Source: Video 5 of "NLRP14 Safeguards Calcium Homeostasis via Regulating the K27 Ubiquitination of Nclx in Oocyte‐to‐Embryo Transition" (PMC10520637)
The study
The authors made Nlrp14 knockout mice with CRISPR/Cas9 and compare oocytes and embryos from knockout and control females, including their organelles, calcium and development.

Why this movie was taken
It is one of four MitoTracker movies (Videos 5-8) of control and knockout oocytes during meiotic maturation. This one is listed as control (the paper's controls are Nlrp14+/+ or Nlrp14+/- females). Germinal-vesicle-stage oocytes were cultured in M2 medium with 0.1 µM MitoTracker (red), a live dye that depends on mitochondrial membrane potential, so brightness reflects both where mitochondria are and how active they are. Time-lapse confocal microscope; single red channel, one field, no separate panels. Scale bar labelled 20, presumably µm. A clock is printed (days, hours:minutes:seconds), but it reads zero in both the first and last frames supplied, so the frame interval and total duration are unknown. Genotype is not labelled in the frames; it comes from the supplementary list.

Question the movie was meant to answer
How are mitochondria distributed in control oocytes, and does their distribution change during meiotic maturation?

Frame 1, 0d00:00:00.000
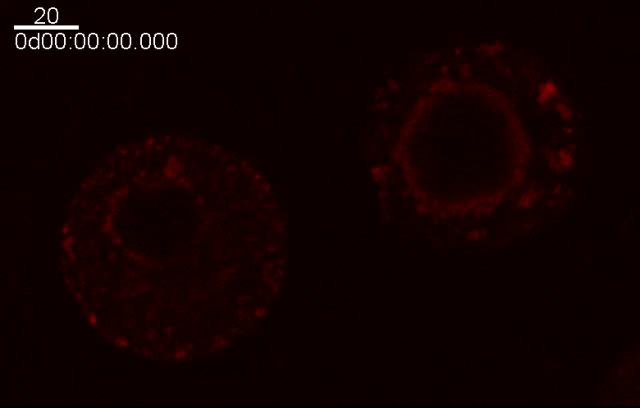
These are fully grown mouse oocytes held at prophase I, when the intact nucleus, or germinal vesicle (GV), sits in cytoplasm packed with maternally supplied mitochondria. In ovarian follicles, high cAMP keeps CDK1 inactive. Once the oocyte is released into inhibitor-free medium, CDK1 activates, the GV breaks down, a spindle forms and moves to the cortex, and a polar body is extruded. In another mouse study, mitochondria were dispersed before GV breakdown and accumulated around the assembling spindle over the next 2-3 h, which needed actin nucleated around the spindle (PMC6959240). This movie asks how control mitochondria are arranged and whether maturation rearranges them.

The lower oocyte, just over 70 µm across, is still at GV stage: an off-centre zone about 25 µm wide excludes MitoTracker, as an intact nucleus would. Its polarized mitochondria form small clusters beneath the cortex and a patchy rim around the GV, with fainter signal between.

The other oocyte has a denser, nearly continuous ring about 42 µm across, with larger clumps outside it. Faint cytoplasmic signal continues beyond the ring to a cell edge about 68 µm across, so the ring lies inside the oocyte. Its dark centre is about 33 µm wide, large for a GV. This oocyte may already have passed GV breakdown: in the study's other control movie, where transmitted light shows the nucleus, the mitochondria-free zone widens to about half the cell's diameter after the nucleus disappears. Overall signal is low, perhaps because dye loading has just begun.

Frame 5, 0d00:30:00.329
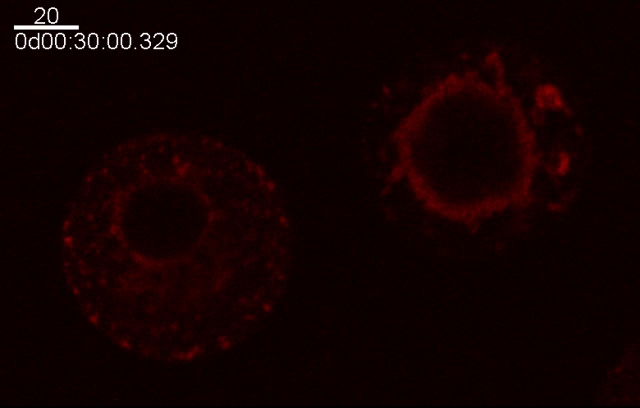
Polarized mitochondria build up around the interior of both oocytes, much faster in the upper one. Over 30 minutes its MitoTracker ring thickens and brightens by about 60%, while the outer clusters change shape and position but keep roughly the same total signal. By 15 minutes strands bridge the ring and the outer clumps, and some remain at 30 minutes. The bridges suggest that mitochondria are moving inward, perhaps along microtubules. However, the outer pool is not yet clearly depleted, so dye uptake or rising membrane potential in the ring could explain much of the brightening; a focus shift could also contribute. The wide central zone, about 33 µm, still fits an oocyte already past GV breakdown better than an intact GV.

The lower oocyte stays at GV stage, as expected since mouse GV breakdown commonly takes an hour or more after release. Its perinuclear rim becomes more continuous and gains signal faster than the cytoplasm as a whole, the clump beside the GV loosens, and cortical clusters persist.

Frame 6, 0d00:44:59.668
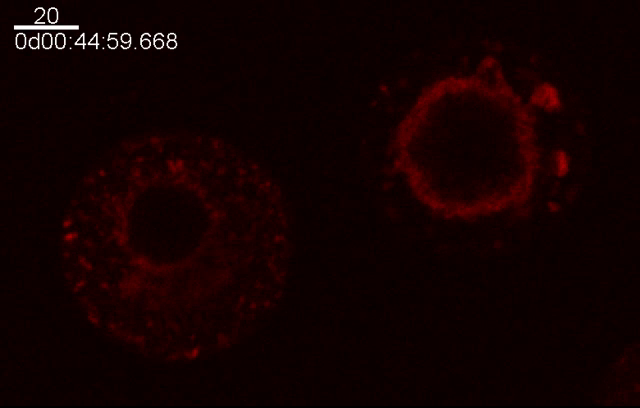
The upper oocyte is consolidating the mitochondrial ring it built earlier and still adding to it: in 15 minutes the ring brightens by nearly a fifth, while the outer clusters begin to shrink slightly. The strands on its left and lower sides have been lost or drawn in, leaving a smoother ring. The two large clumps on the other side have become more compact but stay separate, so not all polarized mitochondria are being gathered; some aggregates are probably poorly coupled to the motors and cytoskeleton that move the others. The strand at the top now looks like a small loop joined to the ring. A slight focus change could also alter these fine links. The dark centre stays about 33 µm wide, still large for a GV.

The lower oocyte remains at GV stage, with an intact zone of about 25 µm excluding mitochondria, although that zone has moved roughly 2 µm closer to the cell centre. Its clusters look coarser and less confined to the cortex, while its perinuclear rim keeps gaining signal slightly faster than the rest of the cytoplasm. Both changes fit a slow, steady recruitment of mitochondria toward the GV.

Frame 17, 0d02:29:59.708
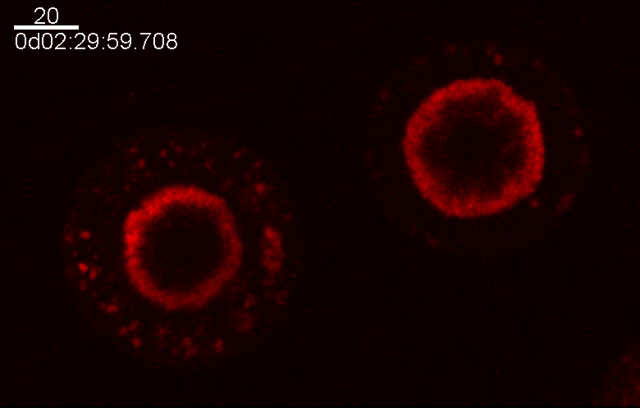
The lower oocyte has now gathered much of its polarized mitochondria into a closed ring, probably as it passed through GV breakdown. Its dark zone leaves its off-centre position gradually: it is still about 7 µm from the cell centre at 1 h, about 4 µm at 1 h 15 min and under 2 µm at 1 h 30 min. The rim closes between 1 h 15 min and 1 h 30 min, when the zone also widens from about 25 to 28 µm. The diffuse mitochondria beside the GV are drawn into the ring, which sharpens and brightens by 2 h 30 min. Peripheral clusters persist, so recruitment is partial. In the study's other control movie, the nucleus disappears from transmitted light between 1 h and 1 h 45 min, and the mitochondria-free zone then widens and moves toward the cell centre, which supports GV breakdown here. In other mouse oocytes, mitochondria gather around the assembling spindle after GV breakdown, helped by spindle-associated actin (PMC6959240). Without a DNA or spindle label, an intact GV moving to the centre cannot be excluded, and rising dye uptake or membrane potential may add brightness.

The upper oocyte's two large clumps join its ring and are largely absorbed, contradicting my suggestion that they were poorly coupled to transport; the outer clusters now cover well under half the area they did earlier. Its wide dark centre is better explained as a forming spindle region: this oocyte was probably already past GV breakdown.

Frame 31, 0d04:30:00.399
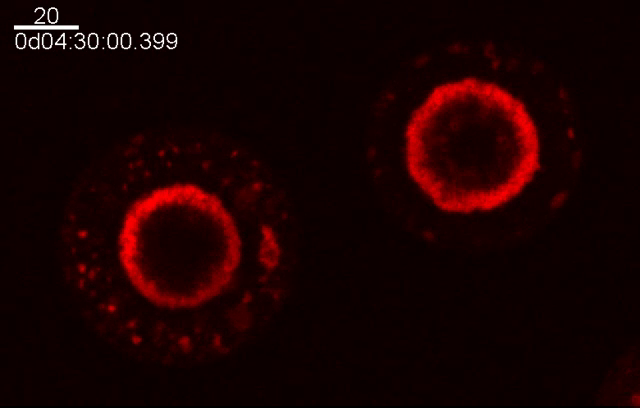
Both oocytes have entered a holding phase: their polarized mitochondria stay as closed central rings, and consolidation has replaced large-scale recruitment. The upper oocyte absorbs a small satellite cluster within 15 minutes, then its ring loses its notches and tightens by about 2 µm. Its central zone also narrows slightly, to about 30 µm. The lower ring keeps its size, and its peripheral clusters and large lateral aggregate persist, so part of its mitochondrial pool remains outside the ring.

Both rings brighten gradually, more clearly than most peripheral clusters. Denser packing or higher membrane potential could explain this, though continued dye uptake may contribute.

Neither ring moves toward the cortex, and no polar body is visible. This fits prometaphase I, when other mouse oocytes assemble a central spindle before migration. The lower oocyte's round zone stays about 28 µm wide, slightly wider than its original GV of about 25 µm. That small enlargement favours GV breakdown, though it does not prove it.

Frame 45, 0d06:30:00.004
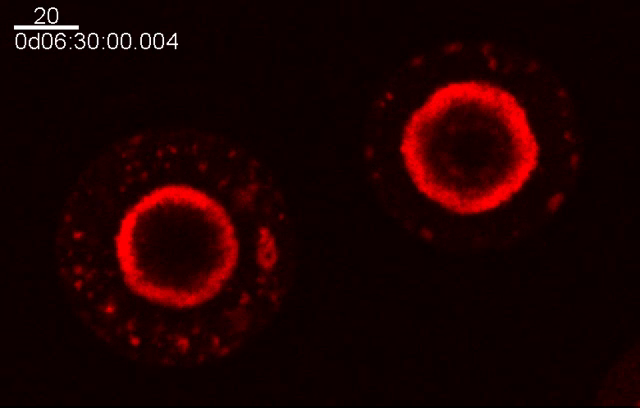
Both oocytes remain in the holding phase, with recruitment essentially finished. Each mitochondrial ring stays closed and central, keeping its outer width of about 42 µm in the upper oocyte and 38 µm in the lower. The small ring shifts match drift of the whole cell, so they are not migration. The outer clusters barely move in two hours, and the lower oocyte's lateral aggregate stays separate, so these mitochondria are probably anchored or cut off from inward transport.

The upper ring brightens and its inner edge spreads slightly inward. Faint MitoTracker signal persists inside it, at times as a weak inner arc. Some mitochondria may be entering the central zone, though signal from above or below the focal plane could look the same.

In other mouse oocytes, spindle elongation and movement to the cortex typically come several hours after GV breakdown. Neither oocyte shows an elongated zone, migration or polar body, so prolonged prometaphase I, slow maturation during imaging, and, in the lower oocyte, a retained GV all remain possible.

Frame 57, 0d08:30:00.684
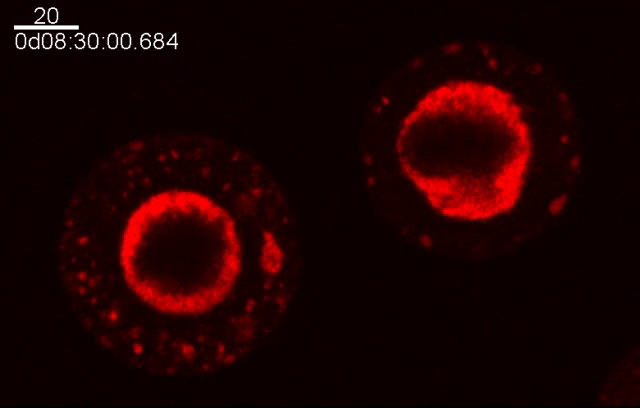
The upper oocyte leaves its holding phase and is probably entering metaphase I, with its spindle elongating and starting to move off centre. Its mitochondrial ring stays nearly round until about 7 h 15 min, then thickens at the top and bottom. Between 7 h 45 min and 8 h 15 min its dark zone quickly becomes an oval, now roughly 34 by 19 µm, plausible for a meiosis I spindle and its surroundings. Mitochondria thin out at the left end and mass along the flanks and lower side, so the left pole is probably leading. The ring there bulges only slightly and remains about 11 µm from the cortex, so migration has barely begun. In other mouse oocytes, actin drives this movement. A tilting spindle could also change the zone's outline, but this strengthens the case for earlier GV breakdown here.

The lower oocyte keeps a round, central zone about 27 µm wide. Its ring's inner edge roughens slightly, and its outer clusters persist. It is either lagging or still holding an intact GV.

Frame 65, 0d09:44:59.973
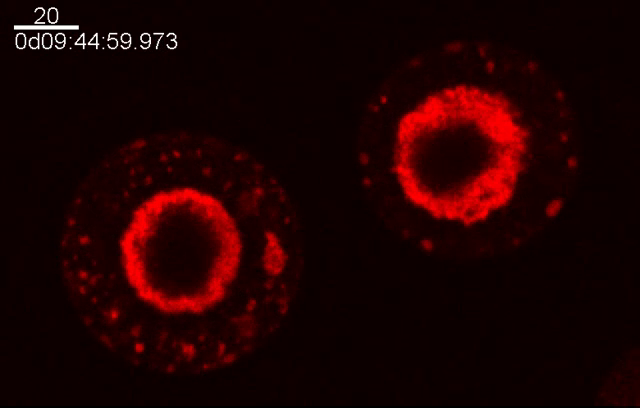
The upper oocyte's spindle has probably turned or tilted rather than continuing toward the cortex. Until about 9 h its mitochondria keep leaving the left end, where the ring almost opens, and mass behind on the opposite side, as expected if a spindle pole were leading. Between 9 h 15 min and 9 h 30 min that end closes again, and by 9 h 45 min the dark zone is a shorter, tilted oval of about 26 by 21 µm inside a thicker ring. The ring remains about 12 µm from the cortex and no polar body is visible, so my earlier reading that migration had begun is weakened. A spindle tilting out of the focal plane would shorten the zone this way; spindle shortening or mitochondria refilling the left side are alternatives.

The lower oocyte still has a round, central zone and stable outer clusters. Both rings develop rougher, scalloped outer edges, perhaps as mitochondria regroup into clumps. The lower oocyte still shows no clear sign of spindle elongation.

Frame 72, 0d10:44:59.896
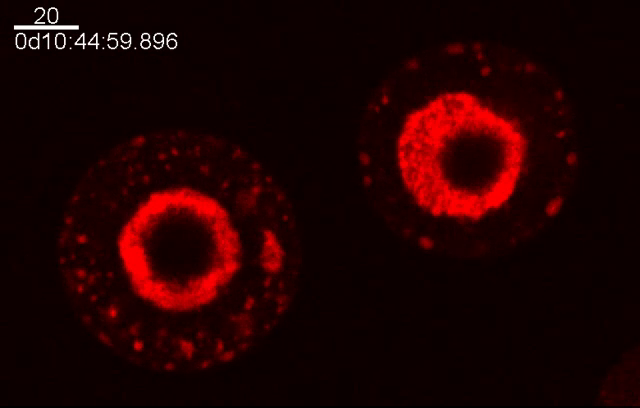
The upper oocyte's spindle has probably continued turning, and its pole now seems to face along the viewing axis. By 10 h the oval zone that excludes mitochondria tilts more steeply. At 10 h 15 min mitochondria fill in its left side, and by 10 h 45 min the zone is round and about 19 µm wide, matching the oval's earlier short axis, as expected for a spindle seen nearly end-on. Its outer clusters hold their positions, so a focus shift is unlikely. Mitochondria now mass about 13-14 µm thick on the left but only 6-7 µm on the right, reversing the earlier asymmetry. The spindle may therefore be heading the opposite way, but the ring stays far from the cortex and no polar body is visible.

The lower oocyte's round zone, long steady in size, narrows gradually from about 26 to 23 µm as its ring thickens inward, a trend seen in each frame since 10 h. An intact GV should resist this, so spindle assembly after GV breakdown becomes more likely. In the study's other control oocyte, the mitochondria-free zone likewise narrows over hours after the nucleus has gone.

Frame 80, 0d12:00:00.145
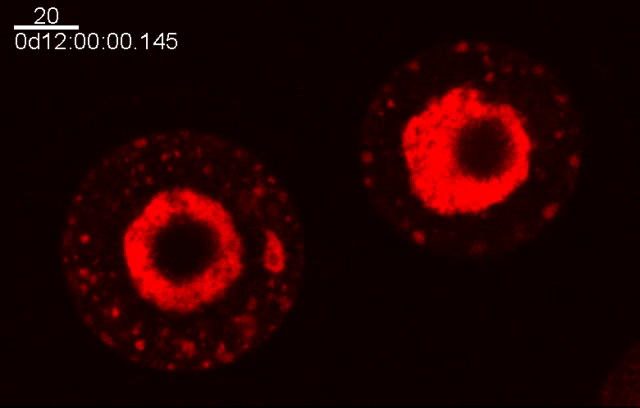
The upper oocyte's spindle still appears to be held at meiosis I, now set eccentrically inside its mitochondrial mass rather than moving to the cortex. Its mitochondria pile up to about 16 µm thick on the left and thicken below, while the opposite wall stays near 6 µm. The zone excluding them remains round, about 18 µm wide, and shifts roughly 4 µm within the oocyte, up and to the right. In other mouse oocytes, mitochondria collect behind a moving spindle and thin out ahead of it (PMC6959240), so this asymmetry could precede migration. However, the ring's outer edge on that side stays about 16 µm from the cortex, so the spindle and mitochondria are probably rearranging within the ring. A small mitochondrial lobe at the top forms by 11 h and persists.

The lower oocyte's zone narrows further, to about 20 µm, as its ring thickens inward. This sustained trend strengthens the case for GV breakdown, though there is still no elongation. Its lateral aggregate keeps its size and stays separate.

Neither oocyte shows a polar body by 12 h, when most cultured control oocytes elsewhere have reached metaphase II (PMC4074394), suggesting delay or arrest, perhaps from imaging or culture conditions.

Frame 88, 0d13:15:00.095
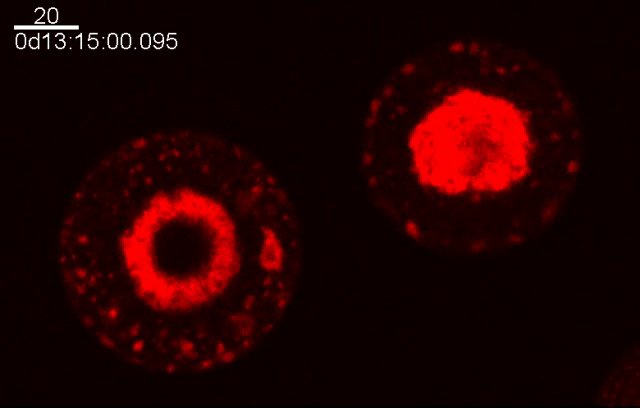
The upper oocyte's spindle is probably leaving the imaged plane, moving along the viewing axis toward which its pole already seemed to face. MitoTracker signal creeps into the zone that excluded mitochondria from 12 h 15 min, narrows it through 13 h, then nearly fills it in the last 15 minutes. Meanwhile the mitochondrial mass shrinks from about 40 to 33 µm in height, mainly from below. A section nearing the end of a mitochondrial shell would look like this. The oocyte's outline and most outer clusters hold steady, so the shell probably moved within the cell, though slight cell rotation could contribute. Alternatively, mitochondria are invading as the spindle shortens or disassembles. My suggestion of delay or arrest is now weaker here, because migration and a polar body could lie outside this plane.

The lower oocyte's round zone narrows only slightly, to about 19 µm, with no elongation. Its lateral aggregate keeps its size and its fainter centre, and stays separate.

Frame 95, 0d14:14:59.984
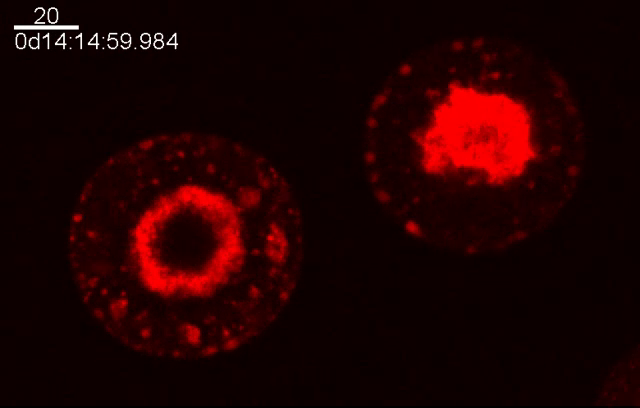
The upper oocyte's mitochondrial mass keeps leaving the imaged plane or breaking up, and no longer resembles a spindle enclosed by a shell. By 13 h 30 min its faint interior opens toward the lower side; the mass then retreats upward from below and becomes jagged. About 23 µm of sparse cytoplasm now lies below it, well over the gap above. Its outline and outer clusters hold steady, so mitochondria are moving within the cell, probably with a spindle migrating mostly out of plane, although dispersal from a disassembling spindle would look similar. No polar body is visible in this plane.

In the lower oocyte, the inward narrowing stops: by 14 h the zone is about 20 µm wide and faintly oval, with a slightly thinner ring. The change is only about 1 µm, so it ends the narrowing without arguing against spindle assembly. In the final 15 minutes the cell's profile shrinks and its clusters change pattern, with new aggregates appearing, so the oocyte has probably rolled or shifted, bringing other mitochondria into view. GV breakdown there remains likely but unproven.

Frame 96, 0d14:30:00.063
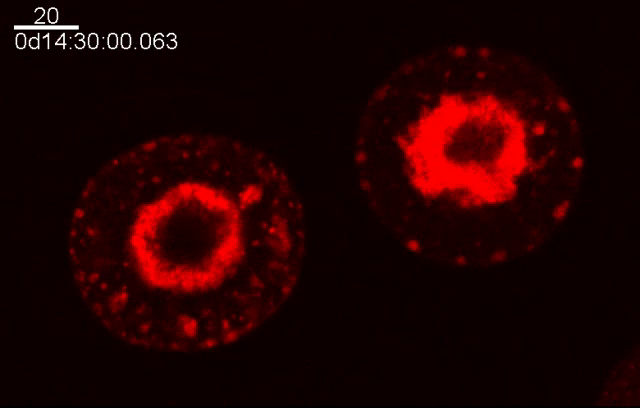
The upper oocyte still has an intact mitochondrial shell around a zone that excludes them. What looked like filling or dispersal was therefore mostly a section through the shell's edge. Within 15 minutes the dark zone reopens as a tilted oval of about 19 by 13 µm, and the mass regains height, from about 32 to 36 µm. The cell outline shifts by about 4 µm and widens slightly while its outer clusters change pattern, so the oocyte has probably rolled or moved in depth. This weakens my reading of spindle disassembly and also of out-of-plane migration: the sparse region below narrows from roughly 21 to 18 µm, leaving the shell only mildly off-centre. Retained meiosis I is plausible, but a spindle reforming after an unseen division cannot be excluded. No polar body is visible.

The lower oocyte keeps its closed ring and roughly 21 µm zone. Its lateral aggregate fades while a cluster brightens against the ring, probably because the plane has shifted again.

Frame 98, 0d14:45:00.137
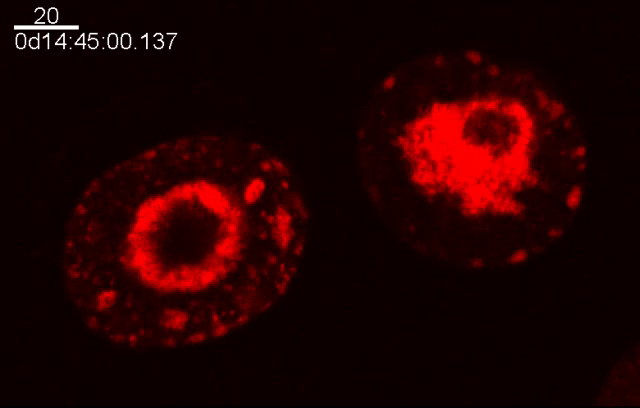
The upper oocyte's mitochondrial shell now looks strongly lopsided, with its spindle region at the upper right, but cell rolling may have produced much of this change. The zone excluding MitoTracker shifts about 6 µm within the cell and becomes a rounder profile, roughly 17 by 14 µm. Its outer wall thins to 3-4 µm, while mitochondria mass up to about 20 µm thick behind it. A spindle pole leading toward the cortex would leave its mitochondria trailing like this. However, most outer clusters turn together by roughly 8° around the oocyte and a few vanish or appear. The shell still lies about 12 µm from the cortex, and no polar body is visible, so migration remains unproven.

The lower oocyte changes from nearly round to clearly oval: it lengthens from about 76 to 82 µm and narrows from about 68 to 64 µm without a change in its sectional area, and its ring elongates slightly along the same axis while the zone stays about 20 µm wide. Cell and shell stretching along one axis would fit the start of anaphase I around a central spindle. No bulge or furrow confirms division yet, and because both oocytes shift at once, a disturbance in the dish that compresses or tilts the cell is an equal alternative. The cluster that brightened against its ring is now clearly separate.

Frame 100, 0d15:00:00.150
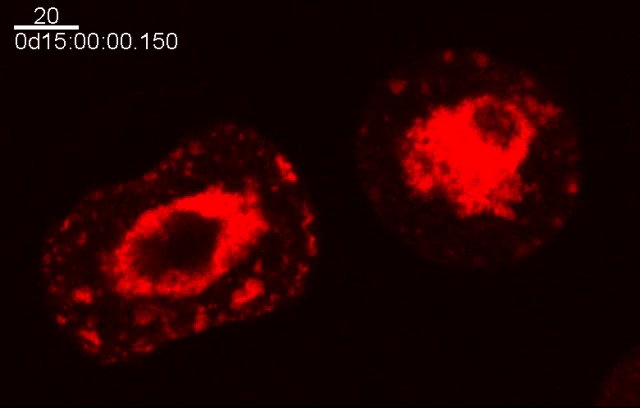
The lower oocyte has probably entered anaphase I around a central spindle and begun to divide; the oval of the previous 15 minutes was probably its first elongation. The cell stretches further, from about 82 to 90 µm, and opposite sides draw in to a waist roughly 50 µm wide. Its mitochondrial ring stretches along the same axis, and the zone inside becomes an oval of about 30 by 19 µm, as expected if a spindle were elongating across the future furrow. An intact GV should not cause this, so GV breakdown is now strongly favoured. In mouse oocytes whose spindles fail to migrate, division can be nearly equal, with two large cells (PMC4074394). Mechanical distortion cannot yet be excluded, and separation is not visible.

The upper oocyte's mitochondria close in on its eccentric zone, now about 13 µm wide, and reach toward a cortical cluster. Its outer clusters shift again, so rolling may contribute; no polar body is visible.

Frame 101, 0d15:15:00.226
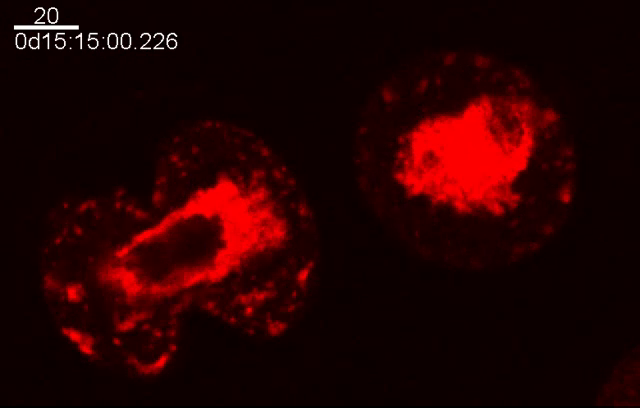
The lower oocyte is now clearly in cytokinesis, probably at anaphase I, so mechanical distortion no longer fits. A furrow cuts in from opposite sides, narrowing the waist from about 50 to 32 µm in 15 minutes and rounding each half into a lobe. RhoA-driven actomyosin normally powers such a furrow, and spindle signals place it. Here it crosses the middle of the mitochondria-free zone, now about 35 by 15 µm, as expected over a central spindle's midzone. The lobes are similar in size, so the oocyte is heading for two large cells rather than a small polar body, which fits a spindle that never reached the cortex. Mitochondria thin along the flanks and mass up to 19 µm thick at the right end, so the right cell may inherit more of them. Separation is incomplete, and the furrow could still regress.

The upper oocyte stays round, without a furrow or polar body; mitochondrial signal encroaches further on its eccentric zone, which may reflect refilling or a shifted section.

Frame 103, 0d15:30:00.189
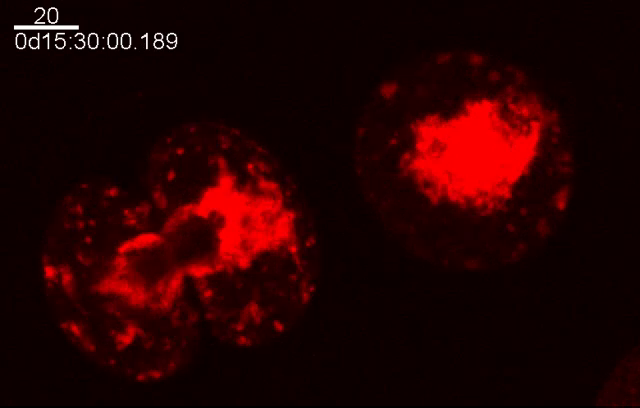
The lower oocyte's cytokinesis is nearing completion, with the furrow now dividing its mitochondrial shell as well as its cortex. In 15 minutes the waist narrows from about 32 to 15-18 µm and the cleft deepens on both sides, bringing the two lobes close together. The zone excluding mitochondria is pinched into two linked compartments, as expected if the actomyosin ring is compressing the anaphase midzone while chromosomes lie on either side, though DNA is not visible. The shell divides unevenly: the right lobe keeps a dense mass about 20 µm thick, the left only a thinner, broken rim. This supports unequal mitochondrial inheritance despite similar lobe sizes, at least in this plane. A bridge remains, so separation is unconfirmed.

The upper oocyte's mitochondrial mass shifts about 3 µm toward the cortex on the side of its eccentric zone, while the cell outline stays nearly fixed. Mitochondrial signal breaks into the zone further. Slow migration is possible, but a changed section could do the same; no furrow or polar body is visible.

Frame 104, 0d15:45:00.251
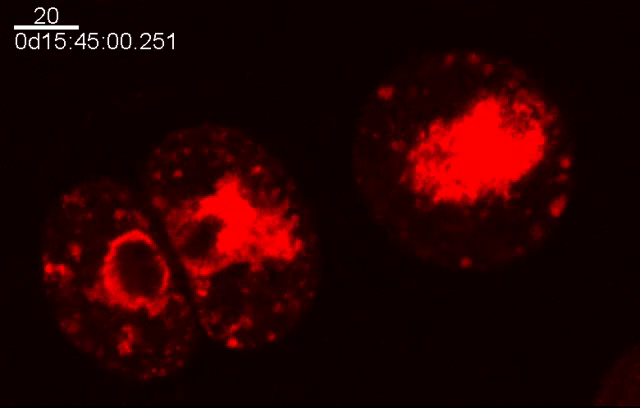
The lower oocyte has divided into two similarly large cells, at least in this plane. The remaining bridge is gone: a continuous dark cleft now runs between the halves, which flatten against each other. A thin midbody bridge could persist, so final abscission is unproven, but furrow regression now looks unlikely. The two profiles match circles of about 53 and 60 µm, so neither is a polar body of normal size.

Each cell keeps its own mitochondria-free compartment. On the left, mitochondria quickly seal the side that opened toward the furrow, turning a broken rim into a closed shell around a zone about 15 by 18 µm. On the right, the zone is smaller, with most mitochondria still massed on its far side. The right cell holds about twice as much densely packed mitochondrial area in this plane, more than its larger size explains, so inheritance remains unequal. After meiosis I, mouse oocytes normally assemble a second spindle without interphase; shells recruited by new microtubules would fit that, though re-forming nuclei would look similar without a DNA label.

The upper oocyte's mitochondrial mass continues off centre for a second interval, and its leading edge closes from about 10 to 6 µm from the nearby cortex. The eccentric zone lies in front and the mass trails behind, the arrangement seen when other mouse oocytes move their spindle (PMC6959240). Late migration is therefore plausible, although slight rotation of its outer clusters leaves a changed section possible. It shows no furrow or polar body.

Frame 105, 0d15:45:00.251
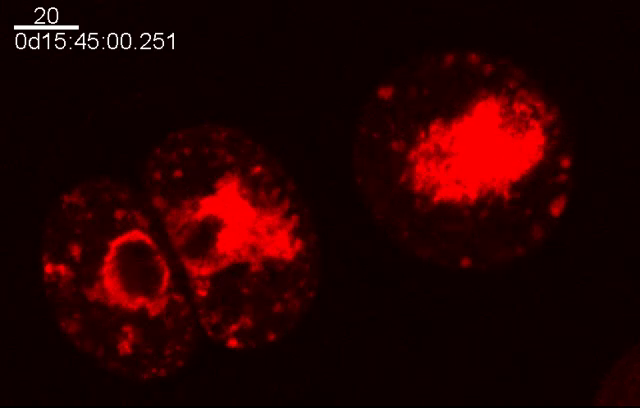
Neither oocyte has had time to change: the clock still reads 15 h 45 min and the mitochondria are in identical positions, so this is the same moment repeated. It therefore can't show whether the lower oocyte's division is stable, whether its two daughter cells are assembling second meiotic spindles or re-forming nuclei, or whether the upper oocyte's mitochondrial mass is still edging toward the cortex.

The state reached still bears on the movie's question. In the lower oocyte, polarized mitochondria went from scattered clusters to a dense central shell, which was then split unequally between two similarly large cells. In the upper oocyte, an existing ring absorbed most of its outer clusters and thickened into a dense mass that now lies off centre, with no furrow or polar body in this plane. Such a near-equal division is unusual for mouse meiosis I, so it may reflect imaging or culture stress and shouldn't be taken as typical control behaviour.

